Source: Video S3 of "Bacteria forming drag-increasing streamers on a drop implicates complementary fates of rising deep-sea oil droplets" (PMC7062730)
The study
The authors pin a single crude oil micro-droplet in a microfluidic channel (100 µm high) and pump a bacterial suspension past it in a closed loop. The still drop in moving fluid stands in for a small oil droplet rising through a microbe-rich layer of the deep sea after an oil spill.

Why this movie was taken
It is the long time-lapse of a main experiment with the hydrocarbon degrader Pseudomonas sp. (strain P62, ATCC 27259), grown in nutrient broth to mid-log phase (OD600 0.35) before being let into the channel. The dark round object is the oil drop (surrogate Macondo crude, about 175 µm across), held at the top and bottom channel walls. Transmitted light, differential interference contrast, 20x objective, focused at mid-channel; no fluorescent markers. Flow runs from top to bottom at a mean of 3.6 mm/s, at about 20 °C. Single panel; images were taken every 30 s for about 31 h. The clock at top left gives time since first exposure to the bacteria. Scale bar 100 µm.

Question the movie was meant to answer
Does anything change at or around the drop while the bacterial suspension flows past, and if so, what, where and when?

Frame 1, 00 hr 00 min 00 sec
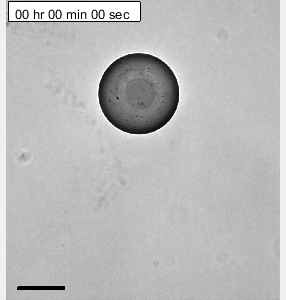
The system is an oil-water interface offered to a stream of bacteria. Pseudomonas P62 is a rod-shaped hydrocarbon degrader about a micrometre or two long. In related strains, cells reach oil by swimming or by being carried to it, adhere through hydrophobic surfaces and appendages, and may divide and secrete extracellular polymeric substances (EPS) and biosurfactants. Here the broth already supplies easy carbon, so colonising the drop need not mean eating it. The mean flow crosses one drop diameter in about 50 ms, far faster than pseudomonads typically swim (tens of µm/s), so the flow should largely set where cells meet the oil, with slow-moving water at the upstream and downstream poles and stronger shear along the flanks. The experiment asks whether cells can nevertheless hold on and build something there.

At first exposure the interface appears bare. The drop's outline is smooth and circular, as expected when interfacial tension alone sets its shape, and no film, aggregate or trailing thread is visible at its edge or downstream. Single suspended cells are too small and fast to resolve, so a few adsorbed cells cannot be excluded. The faint specks beside the drop are probably on the channel walls. Those inside its outline are more likely carried in or on the oil: in a companion recording made just after pinning, such specks circulate while the drop stays put, so the contact lines are fixed but the interface is still mobile. Neither set shows colonisation.

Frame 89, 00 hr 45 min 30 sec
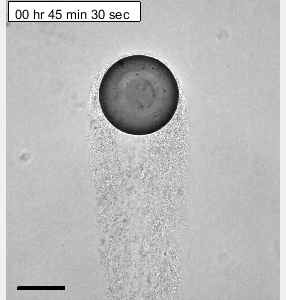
Particulate material, probably cells held together in secreted EPS, is now gathering around the drop and streaming from it, although the flow could carry loose cells away within milliseconds. A faint, narrow trail behind the drop is discernible by about 14 to 21 min. It widens by 35 min, when grainy material also lines the rear shoulders, and in the last 10 min it thickens sharply and reaches forward to the drop's sides. The upstream face still looks bare, and the water just behind the rear pole holds less material than the two flanking bands. From about 35 min the drop itself eases downstream by some 3 µm, consistent with added drag from a growing tail.

Pseudomonads typically divide too slowly at 20 °C for growth alone to explain this rise, so capture of passing cells probably dominates. The holders are probably streamers too thin to see: with this strain on the same kind of chip, cells were found trapped along transparent EPS threads behind the drop (PMC6760120), and in a companion high-speed recording a bright cluster hangs in the wake while free cells stream past. Wall-attached cells or shed oil microdroplets could still contribute; unlabelled images cannot separate these. The drop stays nearly circular, and specks within its outline still change places between images, so its surface remains largely mobile.

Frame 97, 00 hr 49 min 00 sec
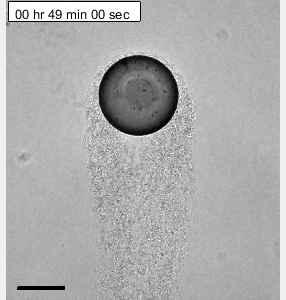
Material is now held farther forward around the drop. In three and a half minutes the grainy fringe has climbed from the flanks onto the upstream shoulders, leaving only the area around the front pole apparently clear. The band has also spread sideways, standing roughly 30 µm off the oil in places, and the wake is about a tenth wider. It looks fuller too, but illumination changes here and raises the contrast even of a fixed wall speck by about a fifth, as much as the wake gains, so no real increase in density is shown. The spread itself continues the trend of the last ten minutes. This interval is too short for a typical division at 20 °C, which strengthens the case for capture over growth.

Cells or cell-EPS threads probably now lodge on the front shoulders and are drawn back around the drop, while material already held snags more. Material so far from the oil need not be attached to it directly, so deposition on the channel walls remains possible, as does shed oil. A clearer pocket persists behind the rear pole, suggesting that the flanks supply the wake. The drop's outline remains smooth and nearly circular, so any interfacial film is not yet visibly deforming it.

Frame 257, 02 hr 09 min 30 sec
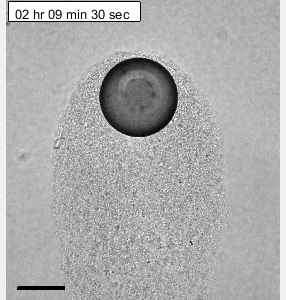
The collecting material now encloses the whole drop. A thin grainy layer, about 10 µm deep, covers the upstream pole by about 1 h 13 min, and the wake has broadened from roughly 230 to 360 µm, over twice the drop's width. Its edge advances fastest in the first 25 min, then slows. Growth is now possible, since 80 min may allow about one division, but exponential division alone would not produce this slowing. Continued capture of cells, perhaps in EPS, probably dominates.

The drop's surface is also stiffening. Specks inside its outline, which had been rearranging between images, progressively hold their positions over the first 90 min, and the pattern is nearly fixed by 2 h. Adsorbed cells, EPS or surfactant could each arrest a mobile oil interface in this way; surface-active oil components could too.

The smooth, blunt-nosed outline suggests that flow diverted around the drop shapes the deposit. No distinct threads are visible, but streamers of this strain can be transparent (PMC6760120), so their absence does not favour wall settling over streamers anchored to the drop. Larger clumps appear at different places late on, suggesting aggregates lodge only briefly. The rear pocket has nearly filled. The drop stays circular and sits about 5 µm farther downstream, perhaps from added drag or slow contact-line creep.

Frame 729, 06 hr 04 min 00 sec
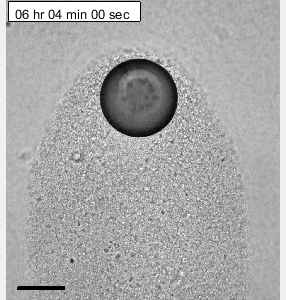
The deposit is behaving like a cohesive mat, probably cells bound in EPS, that creeps downstream while new material is added around it. Three embedded clumps can be followed for hours. Those on both flanks drift downstream and inward toward the wake's midline, and the most trackable one slows from more than 20 to roughly 6-8 µm per hour. Loose cells would clear the view in a fraction of a second, and firmly wall-stuck cells would stay put, as a speck outside the mat does. This corrects my suggestion that clumps lodge only briefly, and weakens static wall deposition, though a mat sliding along the walls remains possible.

The wake widens from about 360 to 410 µm by 3 h 26 min and 450 µm by about 4 h 40 min, then barely changes, so capture and any growth may be nearly balanced by downstream loss. The upstream layer roughly doubles to about 20 µm. Fixed dark spots, probably attached cells or clumps, also accumulate on the channel walls outside the mat, so sticking is not confined to the drop. The drop stays nearly circular; its front edge recedes only slightly, too little to demonstrate oil loss.

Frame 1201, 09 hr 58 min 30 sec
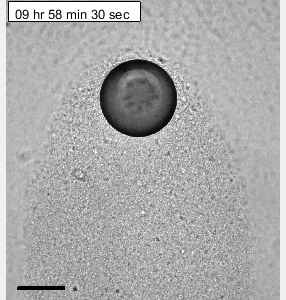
The cohesive mat is now yielding somewhat faster to the flow, and beside the drop loss appears to be overtaking capture. The long-tracked clump behind the drop creeps about 40 µm downstream, speeding up from roughly 8 to 15 µm per hour, and a dark speck farther downstream also speeds up, while the speck outside the mat stays put. The downstream marker travels farther, about 58 µm, so the mat may be stretching as it slides.

The mat's shoulders retreat gradually through these four hours, by about 10 to 25 µm, and their grain becomes weaker toward the end, while the far wake becomes slightly broader. The near-balance I inferred earlier therefore no longer holds near the oil. Probably the EPS network is losing its grip on the drop, or material is being carried rearward faster than it is replaced; a change in pumped flow cannot be excluded. A general failure of cells to stick is less likely, because fixed spots keep accumulating on the channel walls outside the mat and the upstream layer over the front pole is not thinner. The drop remains circular, narrowing by only about 1%, too little to show oil consumption.

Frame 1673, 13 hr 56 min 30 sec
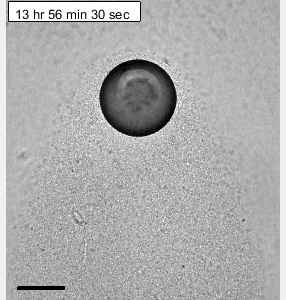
The mat is sliding and probably thinning under shear, as a soft EPS-cell network would. The tracked clump moves about 90 µm downstream in four hours, speeding up from roughly 12 to 40 µm per hour, while the speck outside the mat stays put. Position alone does not explain this: specks farther downstream moved only about 20 µm per hour at the start. The mat's grip is therefore probably still falling, unless the pumped flow rose. The clump becomes elongated, and from about 12 h a flow-aligned thread roughly 60 µm long lies just downstream and travels with it, perhaps EPS being drawn out.

Near the drop, coarse grains give way to a finer, fainter texture and the shoulders retreat further, yet the far wake is slightly broader. The front layer thins to a faint remnant. This tapered shape suggests capture no longer replaces material leaving the shoulders. The loss is not confined to the drop: from about 12 h 30 min the fixed spots on the channel walls outside the mat also dwindle, by roughly a third. That points to something shared, such as cells sticking less, a change in the circulating culture, or stronger flow. The drop keeps its size and circular outline, so oil loss is still not evident.

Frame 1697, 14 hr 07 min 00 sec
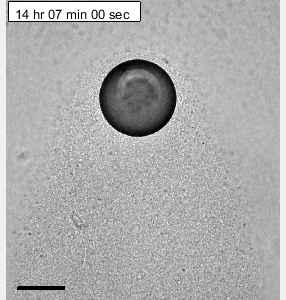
The mat sways back and forth while it creeps, as an elastic EPS-cell network tethered at the drop would in slightly uneven flow. For about seven minutes the long-tracked clump and patches across the wake make no downstream progress, easing 2-3 µm upstream. They then all shift roughly 8-11 µm downstream together. The drop and the speck outside the mat stay put, so stage drift is not the cause.

This need not be a slip. The clump has shown small reversals of this kind since at least 5 h, usually followed by compensating advances, and their size has stayed near 1% of its distance from the drop. In a companion high-speed recording with the same species, a streamer-held cluster swings back and forth about ten times a second, and this platform has been run with a peristaltic pump (PMC6760120). Images taken minutes apart could catch a pulsing mat at different points in its swing, although a single larger yield cannot be excluded.

The net movement, about 9 µm for the clump, is near the roughly 40 µm per hour reached earlier, given this jitter, so my "soft network" picture needs an elastic part. Mat width, drop size and drop outline are unchanged.

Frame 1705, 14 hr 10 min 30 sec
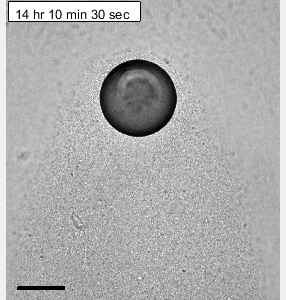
The mat shows only slow creep in this short interval. The long-tracked clump and patches across the wake ease roughly 1-2 µm downstream in three and a half minutes. This is near the limit of detection and smaller than the mat's usual back-and-forth jitter, so it neither confirms nor contradicts the roughly 40 µm per hour average. In particular it does not show that the mat has settled after a slip: a tethered, elastic cell-EPS network swaying in uneven flow would by chance give quiet pairs of images like this one.

The front layer and the broad wake persist without clear gain or loss, so no new capture or shedding can be claimed. The drop and its surroundings shift together by less than a micrometre, which is stage drift; the drop's size and circular outline are unchanged.

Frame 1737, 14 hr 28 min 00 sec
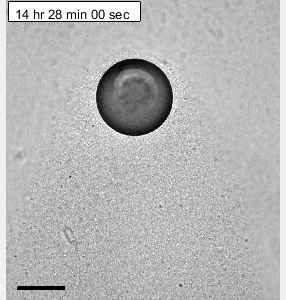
The mat moves downstream faster again, still swaying as it goes. Against the drop, the long-tracked clump and separate patches across the wake advance about 19 µm in seven minutes, ease back about 3-4 µm by 14 h 21 min, then go forward again, about 10 µm of it in the last three and a half minutes. The net 31 µm or so would be near 105 µm per hour, but so short a run overstates the creep because one swing can add or hide several micrometres.

The shared advances and reversals support an elastic network, probably EPS holding cells, that also yields irreversibly. The first and largest advance coincides with a jump of the whole field by about 7 µm and a rise in illumination, so the set-up was disturbed at that moment and the flow may have been too; local stick-slip is not needed. In that step the clump also shifts about 8 µm outward, so the mat may splay slightly there.

The front layer persists; the drop's size and circular outline are unchanged. The drop and the surrounding wall features shift sideways together, which is stage drift.

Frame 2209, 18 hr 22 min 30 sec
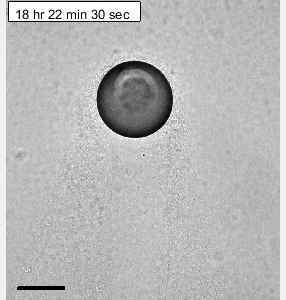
The mat is draining away faster than it is rebuilt. It stays broad until about 15 h 45 min, with the tracked clump creeping at roughly 60-75 µm per hour before leaving the view, so the earlier 105 was not sustained. From about 16 h 30 min the grain fades. By 17 h 44 min the wake's core is clearing, and now two sparse bands trail from the drop's flanks, with the mat just behind the drop narrowed from roughly 350 to 280 µm. The far wake, which had kept its breadth, is now narrowing too. In earlier work on the same platform, this strain's tail likewise dispersed after about 14 h by erosion along its outside and hollowing of its centre (PMC6760120).

This pattern suggests that material is fed round the flanks: as older mat slides out, the sheltered core gets little replacement. The channel walls outside the mat also stay sparsely spotted, well below their 10 h level, so the shortage is not peculiar to the drop. Probably fewer arriving cells stick, or the EPS is weakening as cells age in the recirculated broth; fewer cells in suspension or stronger pumping would also fit. The drop edge stays sharp, so defocus is unlikely.

A thin front layer persists. The drop creeps about 4 µm downstream relative to the wall speck, without measurable shrinkage or deformation.

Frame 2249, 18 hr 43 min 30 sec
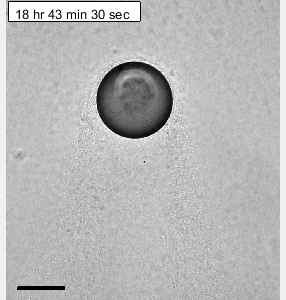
The thinned wake still holds together elastically, though little grain remains to see. A small dark speck in the nearly cleared core just behind the drop advances about 8 µm by 18 h 29 min, eases back 2-4 µm, pushes on to about 20 µm by 18 h 40 min, then returns 8-9 µm. Its net 11-12 µm is near 32 µm per hour. Loose debris would have washed away, so the speck is probably tethered by EPS strands too faint to resolve. My "cleared" core therefore may not be empty of matrix.

Such swings are probably a tether answering uneven flow rather than drainage in bursts: the intact mat swayed too. But a clump at this distance from the drop in the thick mat strayed only about 1.4 µm from its path, whereas this speck strays roughly 3 µm, so the remnant appears more compliant, as fewer strands would make it.

A second speck farther down one flank band, if the same object throughout, travels over 100 µm without visible recoil, suggesting weaker tethering there. Grain in the two bands becomes finer and sparser, and a clump at the wake's outer edge drifts outward and disappears. The shoulders remain grainy, so some capture or retention continues. The front layer persists faintly; the drop creeps downstream by a micrometre or so, and its size and outline are unchanged.

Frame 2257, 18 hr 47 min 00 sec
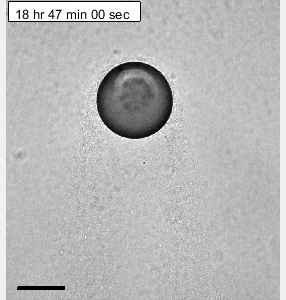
The remnant mat shows no resolvable change in this short interval. The small speck in the thinned core, which had just swung 8-9 µm back, now lies about 2 µm farther downstream relative to the drop. That is near the limit of detection and smaller than its usual sway, so neither a pause nor steady creep can be claimed. Water moving at even a small fraction of the mean flow would carry a free particle away in these three and a half minutes, so its persistence still supports a tether, probably EPS strands too faint to see.

The two sparse flank bands still trail from the drop. A few brighter grains stand out along them, but none can be matched securely with earlier ones, so they could be passing aggregates or mat fragments. The shoulders remain thinly grainy, with no clear rebuilding or further loss. The drop's size and circular outline are unchanged.

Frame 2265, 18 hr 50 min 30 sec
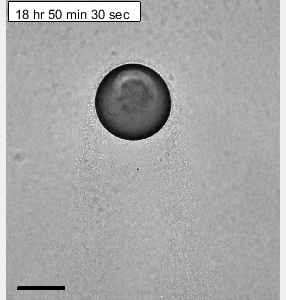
The remnant mat shifts again, inward as well as downstream. Measured against the drop, the small speck in the thinned core moves about 10 µm downstream and a similar distance toward the wake's midline in three and a half minutes. It is still far slower than free water, which supports a tether. The downstream part could be little more than a swing of that tether, but the sideways part is larger than anything the speck has shown so far, suggesting that strands on one side slipped or broke while others held.

A disturbance of the set-up probably played a part. Illumination drops and the field jumps by 3-4 µm between these two images, and the pinned drop itself sits about 2 µm farther downstream relative to the wall features, as though it had been pushed by a brief change in flow. The network's own failure is therefore not the only explanation.

The two flank bands also look narrower and more closely drawn in farther downstream, where several brighter grains have gone. Close to the drop they are slightly grainier and reach its sides, which might be renewed capture of cells, but the lighting change could produce so faint a difference. The drop's outline is unchanged.

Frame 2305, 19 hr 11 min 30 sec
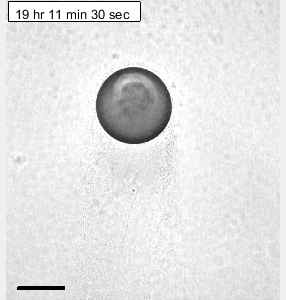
The remnant mat is still yielding in steps, with its flank bands sliding faster than its core. Relative to the drop, the small core speck pauses until 18 h 54 min, then creeps about 20 µm downstream by 19 h 08 min. A bright grain in one flank band, apparently the same throughout, travels about 80 µm over those 14 minutes without visible recoil. This supports weaker tethering in the flank bands, or faster flow there.

In the last three and a half minutes the core speck surges another 15-20 µm downstream and about 10 µm toward the midline. The wake just behind the drop narrows from roughly 240 to 200 µm, and a body beside the front shoulder slips several micrometres downstream. EPS strands probably slipped, but illumination jumps and the field shifts at the same time, so a disturbance that also altered flow is possible.

The brighter image hides faint grain, so neither the front layer's loss nor the full narrowing is certain. The drop's size and circular outline are unchanged.

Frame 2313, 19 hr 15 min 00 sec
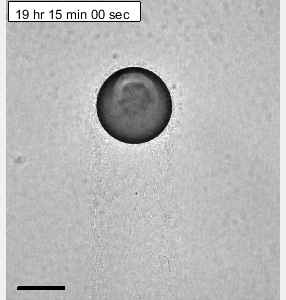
The remnant mat keeps drawing inward and downstream, as a thinning EPS-cell network would if strands slipped unevenly. With illumination back down, grain shows clearly again, yet the wake just behind the drop is still narrow, roughly 185 µm. One flank band now trails about 15-20 µm closer to the midline, while the other shifts less. This supports real narrowing, which I had left open because brightness could have hidden faint material.

Relative to the drop, the small core speck moves about 6 µm downstream and 5 µm sideways, now just past the midline. That is slower than the last surge and shows no upstream recoil, so a faint tether still seems likely, perhaps pulling more toward one side; lopsided local flow could do the same.

A thin grainy fringe still lines the drop's flanks, so some material is retained or still being caught there; at the front pole it is too faint to judge. The body beside the front shoulder barely moves. The drop's size and circular outline are unchanged.

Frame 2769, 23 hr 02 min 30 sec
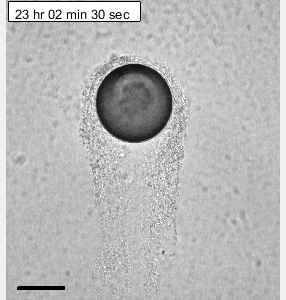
The drop is being colonised again, so draining was one phase of a cycle of build-up and loss. The fringe stays sparse until about 20 h 30 min, grain returns to the flank bands by 21 h 10 min, and the front pole and shoulders fill in from about 21 h 40 min, markedly so by 22 h 27 min. Material now stands roughly 30-35 µm off the flanks and 15-18 µm off the front. The channel walls recover too, and slightly earlier: fixed spots outside the mat multiply from about 19 h 30 min and are back to their 10 h number by 22 h, at new positions. Because both surfaces gain together, a change in the culture, such as stickier or more numerous cells, or weaker flow, is more likely than a change at the drop alone. Earlier work on this platform describes the same strain's film growing back denser after a day as a kind of "life cycle" (PMC6760120). This weakens my suggestion that ageing broth had lastingly reduced sticking.

Captured cells may be held by remnant strands that snag more; growth could contribute. Renewal again runs around the flanks: the bands trail densely while the core lags. A body near one front shoulder creeps about 40 µm rearward and slightly outward, suggesting that the collar is cohesive.

The drop's front edge eases about 5-6 µm upstream against the wall speck, mostly before the rebuilding, with slight elongation along the flow. Lower drag or contact-line relaxation could explain this; oil loss remains undemonstrated.

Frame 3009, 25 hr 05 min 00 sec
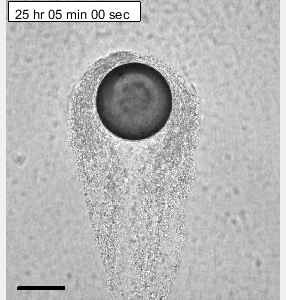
The mat is rebuilding steadily, and the colonised collar is becoming a teardrop-shaped cap with a tapering tail. Over two hours, material on each flank thickens from about 30-35 to 55-60 µm, and the front layer from roughly 18 to 24 µm. One front shoulder gains a denser, finer-grained lens, probably packed cells and EPS. Captured cells probably feed the mat, but near-doubling in two hours would also allow substantial growth.

The two flank bands lengthen, fill with grain and encroach on the core, leaving only a sparse pocket behind the rear pole and a narrow lane near the midline. Late on, the far wake narrows while the collar widens, so older matrix is probably being stretched and drawn inward as flow reconverges behind the drop.

The drop shifts about 3-5 µm further upstream against the wall speck and looks slightly rounder. Because the deposit is growing, this weakens my lower-drag explanation; contact-line relaxation fits better. Oil loss is still not demonstrated.

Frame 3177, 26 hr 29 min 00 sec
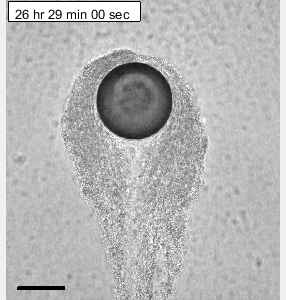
The rebuilding mat is consolidating into a dense collar that bulges out before necking into the tail. Over 84 minutes the material on each flank thickens from about 58 to 75 µm, close to the 12 µm per hour of the previous two hours. That steady rate, with no acceleration, fits continued capture of cells better than unchecked exponential growth, although loss downstream could mask growth.

The fine, even texture of the front-shoulder lens now extends down that flank, and a similar zone forms on the other flank. These are probably cells packed closely in EPS, replacing looser, coarse-grained material. The widest point shifts rearward and the margin becomes lobed and stepped from about 25 h 47 min, while the tail barely widens. The collar may therefore be sagging downstream and shedding parts of its edge into the tail. A narrow, sparse lane behind the rear pole persists, so the flanks still feed the wake.

The front layer grows only slightly. The drop's rear edge recedes perhaps 3 µm, too little to separate rounding from oil loss.

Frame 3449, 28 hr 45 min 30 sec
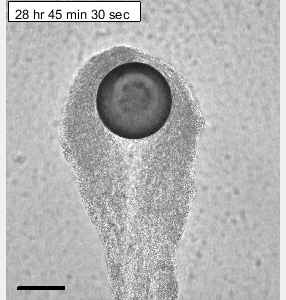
The mat has reached a near-balance at its sides, with material sliding off its edges into the tail about as fast as it is replaced. The collar stays close to 300 µm across, so the steady sideways growth in my last note has stopped. A lobe on the lens-side margin slides downstream roughly 70 µm in 45 minutes, and the tail swells from about 145 to 180 µm by 27 h 35 min, then narrows again. This supports the suggestion that the collar sheds parts of its edge into the tail.

New coarse bulges appear on both flanks beside the drop around 27 h 35 min, probably freshly caught aggregates or older matrix bunching up; their near-simultaneous appearance would also fit a brief flow change. Later the margins smooth, apart from a small spur, and the fine texture extends well behind the drop, suggesting that cells and EPS are compacting as they slide. The front lens thickens from about 28 to 34 µm, so capture or growth continues there. A sparse midline lane persists; the drop's size and outline are unchanged.

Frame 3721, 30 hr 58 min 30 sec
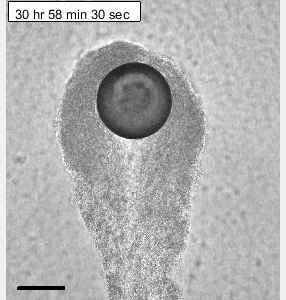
The colony is still building, most clearly on the side facing the oncoming bacteria. The dense front lens thickens from about 34 to 44 µm, with roughly half the gain by 29 h 31 min and slower growth after. No attached mat lies upstream to slide into it, so this must come from newly caught cells, growth in place, or both. The slow water near the front pole probably lets it persist, yet the lens stays lopsided and the other shoulder is thinner and coarser.

The flanks also gain perhaps 5-10 µm each, well below the earlier 12 µm per hour, so the side balance I described is leaky rather than complete. The lens-side flank ends in a step that has moved rearward; behind it the compact, fine texture gives way to coarse grain. The tail broadens modestly, probably because the collar keeps feeding it, while a sparse midline lane persists.

The drop's size and circular outline are unchanged, so after 31 h extensive colonisation is evident but oil consumption is not.

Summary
Bacteria carried past the pinned drop probably stick to the oil and to each other and become embedded in secreted EPS, though the movie identifies neither cells nor EPS directly. Flow supplies material, draws it around the flanks and stretches it into a tail. The interface looks bare and mobile at 0 h. A faint trail appears by 14–21 min, material encloses the drop by about 1 h 13 min, and specks on or in the oil stop rearranging by about 2 h, so the interface has largely arrested. The wake widens to about 410 µm by 3 h 26 min and 450 µm by 4 h 40 min. Embedded markers creep downstream for hours, at 6–9 µm per hour early and over 60 by 15 h, swaying back and forth together as an elastic mat would. From 16 h 30 min it drains, leaving two sparse bands by 18 h 22 min and a thin remnant at 19 h 15 min. Rebuilding starts around 20 h 30 min to 21 h 10 min. By 31 h a dense, lopsided collar about 310 µm wide, with a front layer of about 44 µm, feeds a narrower tail. Capture, growth and loss probably all set its size.

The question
Yes. Material collects first behind the drop and along its flanks, then encloses it, drains and rebuilds as a compact collar and tail. The movie clearly answers whether, where and when: compare the frames at 0 h, 9 h 58 min, 18 h 22 min, 19 h 15 min and 30 h 58 min. An earlier report on this platform describes the same sequence for this strain: streamers within an hour, dispersal after 14 h, denser regrowth after a day (PMC6760120). The movie only partly answers what. Cells bound in EPS are likely, but nothing is labelled, and capture, growth and wall attachment cannot be separated. Comparing first and last frames corrects my earlier "size unchanged": the drop's projected diameter falls about 6%, mostly by 10 h. Without a control, this does not show oil consumption.

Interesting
1. The two mats differ, and the cycle is not confined to the drop. The first mat is broad and loose; the second is compact, sharp-edged and densest upstream. Fixed spots on the channel walls outside it also accumulate to 10 h, dwindle from about 12 h 30 min and return, at new positions, from about 19 h 30 min. A change in the circulating culture or flow is therefore more likely than a change at the oil alone. The pattern is clear, its cause unknown. Log flow and OD, stain cells and EPS, and expose a fresh drop to 20-h suspension.

2. Mat markers advance and recoil together, by about 1% of their distance from the drop, and by more in the thin remnant. This suggests an elastic tether plus irreversible creep. It may be pump pulsation caught at random moments rather than stick-slip: in the high-speed companion movie a streamer-held cluster swings about ten times a second. Some of the largest shifts, at 14 h 14 min, 18 h 50 min and 19 h 11 min, coincide with jumps in field position and illumination. Apply controlled flow steps while tracking beads, with and without EPS-degrading enzymes, and record pressure.

3. The drop narrows early and also creeps downstream by roughly 15–18 µm, then returns about 10 µm upstream from 19 h 15 min, mostly before and during rebuilding. Dissolution, wetting changes, biosurfactant or degradation could contribute. The displacement is fairly secure; the volume loss is not. Compare sterile broth and non-degrading bacteria, image the drop in three dimensions, and measure oil composition and interfacial tension.

